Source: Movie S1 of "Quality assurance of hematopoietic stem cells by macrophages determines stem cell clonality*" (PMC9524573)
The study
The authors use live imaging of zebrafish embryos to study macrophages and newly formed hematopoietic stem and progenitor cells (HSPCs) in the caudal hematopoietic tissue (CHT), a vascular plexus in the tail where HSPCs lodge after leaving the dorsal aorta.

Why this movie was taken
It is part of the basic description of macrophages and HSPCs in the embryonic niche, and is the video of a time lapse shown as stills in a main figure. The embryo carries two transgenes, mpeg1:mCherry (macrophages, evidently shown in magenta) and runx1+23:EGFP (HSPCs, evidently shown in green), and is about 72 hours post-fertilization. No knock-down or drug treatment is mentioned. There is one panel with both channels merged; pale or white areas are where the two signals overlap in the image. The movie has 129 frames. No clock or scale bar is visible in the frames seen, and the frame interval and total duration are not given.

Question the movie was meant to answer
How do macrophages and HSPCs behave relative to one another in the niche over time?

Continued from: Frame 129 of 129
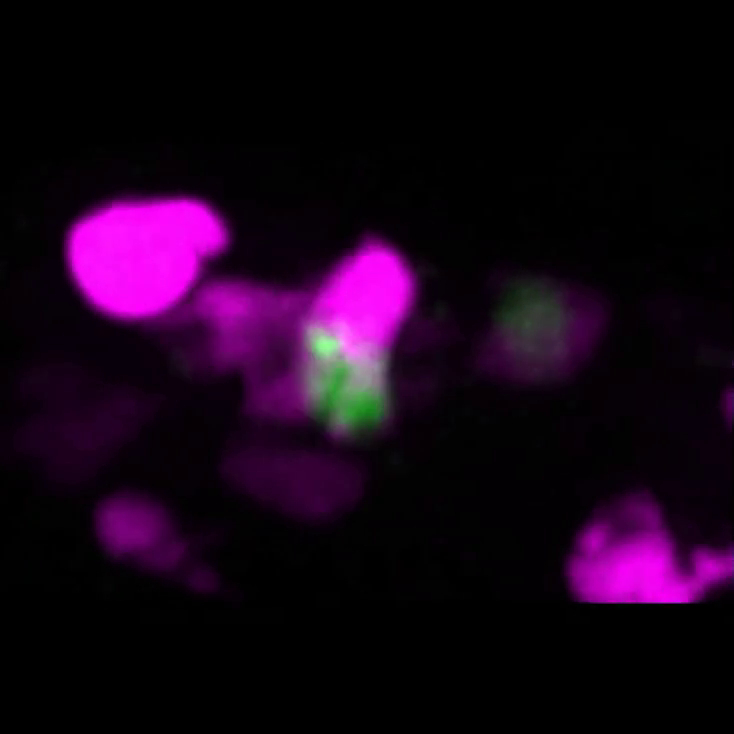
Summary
In the caudal hematopoietic tissue, newly arrived HSPCs lodge in a venous plexus that macrophages patrol, probing cell surfaces and clearing debris. Here one macrophage stays with one HSPC from frame 1 to frame 129 (real time unknown), continually remodelling its grip, probably through actin protrusion and rear contraction. It cups the HSPC, flanks it, and by frame 46 runs a process beneath it toward a dimmer HSPC, which the swollen end of that process probably touches until about frame 84. By frame 60 the macrophage hooks around the far side, and by frames 76–83 it covers the lower part. It then releases most of its hold by frame 106. A new wrap follows from about frame 112: the HSPC is stretched at frames 116–117, recoils by about frame 120, is mostly covered by frame 128 and partly uncovered again at frame 129. Through all this the HSPC's own EGFP keeps a single, whole outline, so what comes and goes is the macrophage over it. The macrophage carries EGFP-positive cargo from the start, which disperses, regathers and travels with its body. Other encounters end sooner, although a fainter macrophage stays beside the dimmer HSPC from about frame 79 and increasingly overlaps it.

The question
The movie answers this partly. It clearly shows that a macrophage can engage an HSPC repeatedly and for a long time, crawling over it, wrapping it and loosening again while the HSPC moves little and stays intact (frames 1, 46, 83, 106, 129). Extensive covering is therefore not the same as consumption. Other HSPCs pass a macrophage and move on (by frame 14), or leave after some fifteen frames beside one (frames 83–99), so encounters vary. The EGFP-positive cargo (frames 14, 46, 98, 106) makes uptake of HSPC material plausible, and the rod reaching the HSPC's edge at frame 119 is the closest the movie comes to showing it, but no piece is seen to pinch off. The HSPC's later fate is open, and one main pair cannot show how common this is or whether it helps the HSPC. Other work in zebrafish describes two outcomes, complete engulfment or sampling of a small portion without killing (PMC12012832); this pair resembles the second more than the first.

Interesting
1. The macrophage's EGFP-positive cargo moves independently of the HSPC (frames 92–106) and grows brighter, from about the HSPC's own brightness at frame 46 to well above it at frame 106. It could be material nibbled from this partner, or debris from an earlier meal being packed together. I am confident it is macrophage cargo, but unsure of its source. Photoconverting a single HSPC before contact and adding a phagosome or lysosome marker would test this.

2. The HSPC is deformed only under the second wrap (frames 111–119), and springs back. The macrophage might be testing it or pulling material from it, or simply squeezing it. Reversible covering and deformation are well supported; a decision by the macrophage is speculative. Longer, high-resolution volumetric imaging with membrane, apoptosis and division reporters would separate these outcomes.

3. A large, rounded mCherry-bright cell appears within one frame interval at frame 84, in a space where smeared EGFP-positive objects had flashed past, then stays and extends a process. Circulation may deliver macrophages to the niche. Lodging is fairly secure, but delivery by blood is only probable because the cell first appears at the edge of the field. Faster imaging with a vessel reporter would show its route.

